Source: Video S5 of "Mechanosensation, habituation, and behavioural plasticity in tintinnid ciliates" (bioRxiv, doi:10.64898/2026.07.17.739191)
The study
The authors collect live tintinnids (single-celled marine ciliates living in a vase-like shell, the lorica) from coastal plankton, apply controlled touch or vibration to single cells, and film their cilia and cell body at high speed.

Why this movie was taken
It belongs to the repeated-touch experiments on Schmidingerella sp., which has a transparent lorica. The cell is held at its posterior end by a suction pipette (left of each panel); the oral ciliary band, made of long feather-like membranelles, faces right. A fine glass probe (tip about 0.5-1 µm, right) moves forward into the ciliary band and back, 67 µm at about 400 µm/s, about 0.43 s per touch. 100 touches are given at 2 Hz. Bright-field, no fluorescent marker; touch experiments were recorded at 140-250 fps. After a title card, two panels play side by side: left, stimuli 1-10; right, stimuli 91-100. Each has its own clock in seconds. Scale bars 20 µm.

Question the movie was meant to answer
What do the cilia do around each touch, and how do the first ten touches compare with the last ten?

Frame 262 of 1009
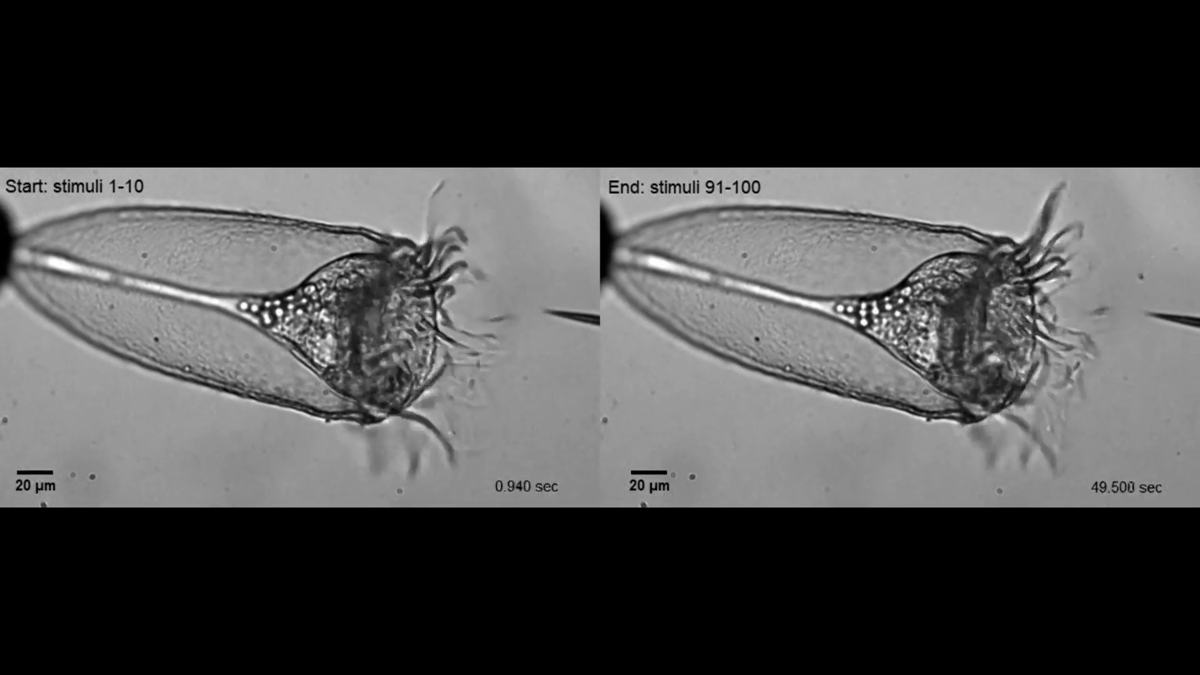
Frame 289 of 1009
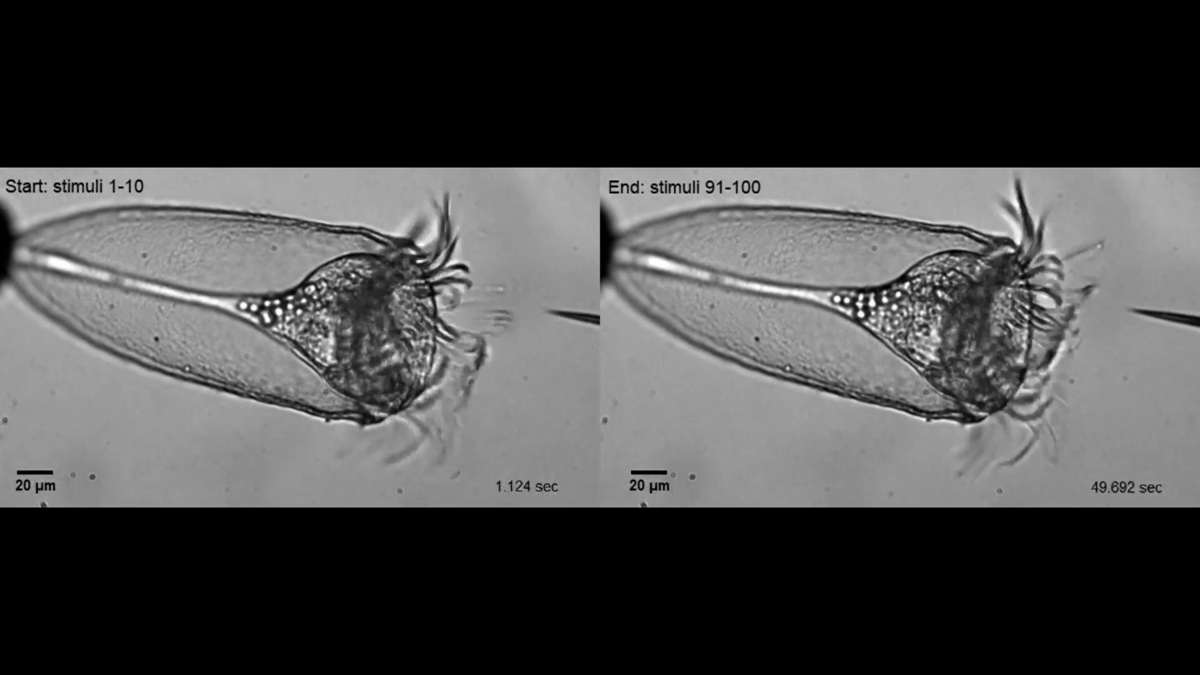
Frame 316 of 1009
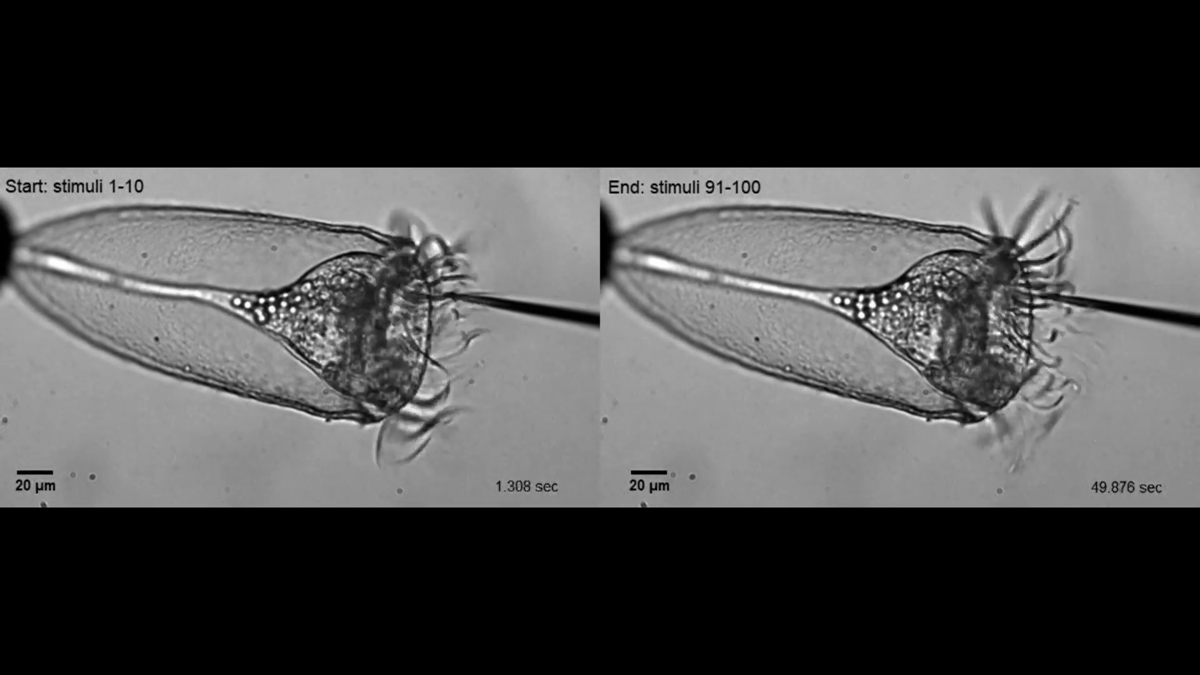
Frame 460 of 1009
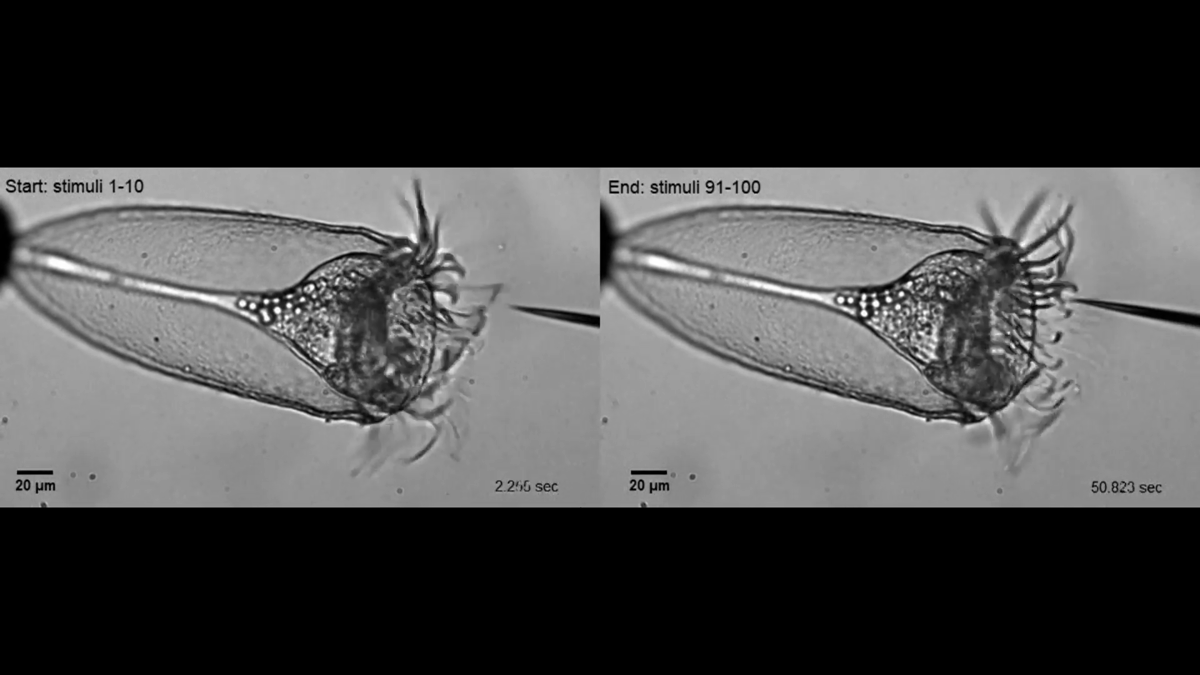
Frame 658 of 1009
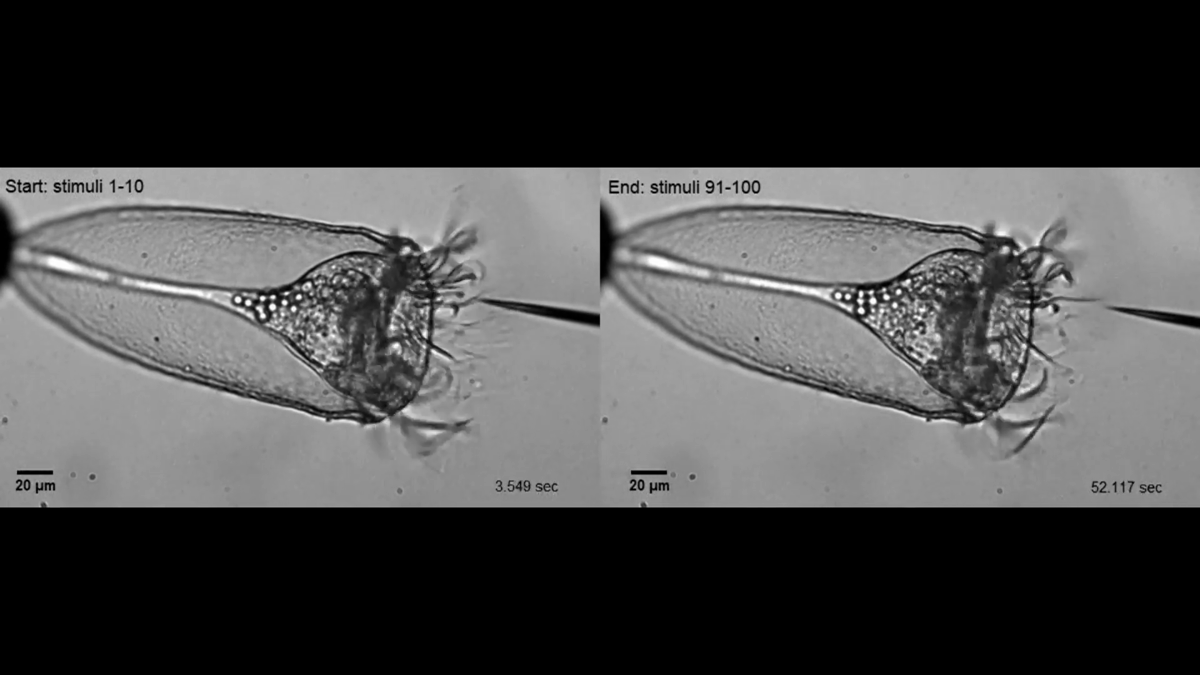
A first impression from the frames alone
Onset moves from tip contact to deep contact within about ten touches. At touches 1 and 2 the rhythm breaks as the probe meets the outermost membranelle tips. At touches 7, 8 and 10 it breaks about 0.09-0.19 s later, with the probe already deep, and the late responses are similarly delayed. Most of the delay is therefore present by touches 7-10 and is little greater at 91-99, while the chance of responding falls further in between. Latency and response probability may thus change on different time scales. One explanation is a raised threshold. Another is two sensory sites: a sensitive, quickly adapting one on the distal membranelles, and a less sensitive one near the membranelle bases or the cell surface that needs a deeper push. The second idea is speculative.

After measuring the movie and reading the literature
Repeated touches delay the ciliary reversal
In one tintinnid cell, touched repeatedly at about two touches per second, the reversal of the cilia started as the probe reached their tips for the first two touches and clearly later from about the sixth touch on, before the cell began to ignore touches.

What is missing comes first: this is one cell and one train of touches. I could not measure a second cell (Video 3 tracking failed three times), and no movie varies probe speed or depth. The cause is untested.

At the first two touches this Schmidingerella cell reverses its ciliary band almost as the glass meets the trailing membranelle tips. Later it beats normally until the probe is well inside. The probe did not change: half-advance to half-withdrawal took 267-282 ms in all 20 touches. Read by eye, onset moved from about +5 ms after half-advance at touch 1 to +129 ms or more at touches 6-10 (rho 0.93, n=10), and four late responders began at about +144 to +227 ms.

The authors' own frequency trace in Fig. 4B, on the same clock, agrees: crossings move from -0.12 to about +0.04 s over stimuli 1-10 (n=9, rho 0.85; rho 0.95 with the eye reading), then scatter without trend over stimuli 6-46 (n=23, rho 0.05). Every one of the first 13 stimuli still evoked a response. In this cell, then, latency changes before reliability does.

Other measurements are less kind. A half-rise detector gave a weaker trend, rho 0.67 (p=0.05) in the upper band and 0.55-0.60 (not significant) in the lower, and put late onsets at +56 to +144 ms. Earlier detectors gave 0.58-0.89. Uneven decoded frames, which mimic phase breaks, account for some of this.

The disagreement matters for mechanism. By eye, several late onsets follow the probe's turnaround, which speaks against a simple depth threshold; by the detector they precede it. A longer time to trigger (about 45%, inferred) and a raised depth threshold (about 30%) therefore remain hard to separate. Intermediate onsets at touches 3-5 give no sign of a switch between two sensory sites, but that idea is untested. Brief refractoriness alone is unlikely: in four of four cases, two to four missed touches did not restore the first-touch latency.

The paper plots the delay without remarking on it. Figs 4, 5 and S5 give occurrence, duration and amplitude only, and already show duration falling faster than probability. Separate habituation of response components is known in C. elegans (PMC12157217). What is left as new is latency as one more component, in one tintinnid cell. Extracting latency from the recordings behind Fig. S5, and repeating trains at different probe speeds, would decide both generality and mechanism.

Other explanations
1. Higher depth threshold (first reader). About 30%, overlapping with the best explanation. For: touches 3-5 start progressively deeper; by the automated detector all four clear late responders and T6-T9 start before turnaround. Against: by eye T6, T8, T10, T91, T95 and T96 start after turnaround, when depth no longer rises. The methods disagree, so depth and delay cannot be separated here.
2. Two sensory sites, distal sensitive and basal insensitive. About 10%. No test in these movies separates it from one site with changing sensitivity.
3. Short refractoriness after the preceding reversal. About 15% as sole cause. Against: after 2-4 consecutive misses (4 of 4 cases: S25, S31, S39, S43) the crossing was -0.043, -0.034, -0.017, +0.051 s, not back to -0.12. For: these pauses last only 1-2 s.
4. Withdrawal responses or spontaneous reversals in weak late cases (T8, T10, T95, T96). About 15% for some of them.
5. Probe drift. Under 5%.
6. Reading or frame-timing artefact explaining the whole trend. About 10%.

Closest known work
Nearest opened: source preprint 10.64898/2026.07.17.739191, same cell and train; reports probability, duration and amplitude, not latency. PMC12157217 (opened in passages): C. elegans tap habituation, where probability, duration and speed of one response habituate separately; same idea, but a nervous system and no latency in what I read. Left as new: latency as a further component, in 1 tintinnid cell. Not opened, abstracts only: PMC3750945, PMC12831135 (C. elegans), PMC11340592 (filter model). Four searches returned no paper measuring touch-to-reversal latency during habituation in a ciliate; the older Stentor literature is not searchable here, so this absence is weak. That latency lengthens with habituation in animals is general knowledge, not checked.

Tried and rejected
Raw frame differences (no use). Library distance, upper band (3 of 10 onsets). Phase-break detectors, misled by uneven frame steps (28, 33); the clock model left residuals up to 7.7 ms. Half-rise detector: weaker trend and earlier late onsets (43). Video 3 tracking: title card in range (38), memory error (41), then no probe signal isolated (42). Dropped from the first version: the claim that late onset after turnaround counts strongly against a depth threshold, because a check disagrees with the eye reading. Not supported: changed stroke; refractoriness cleared by a missed touch.

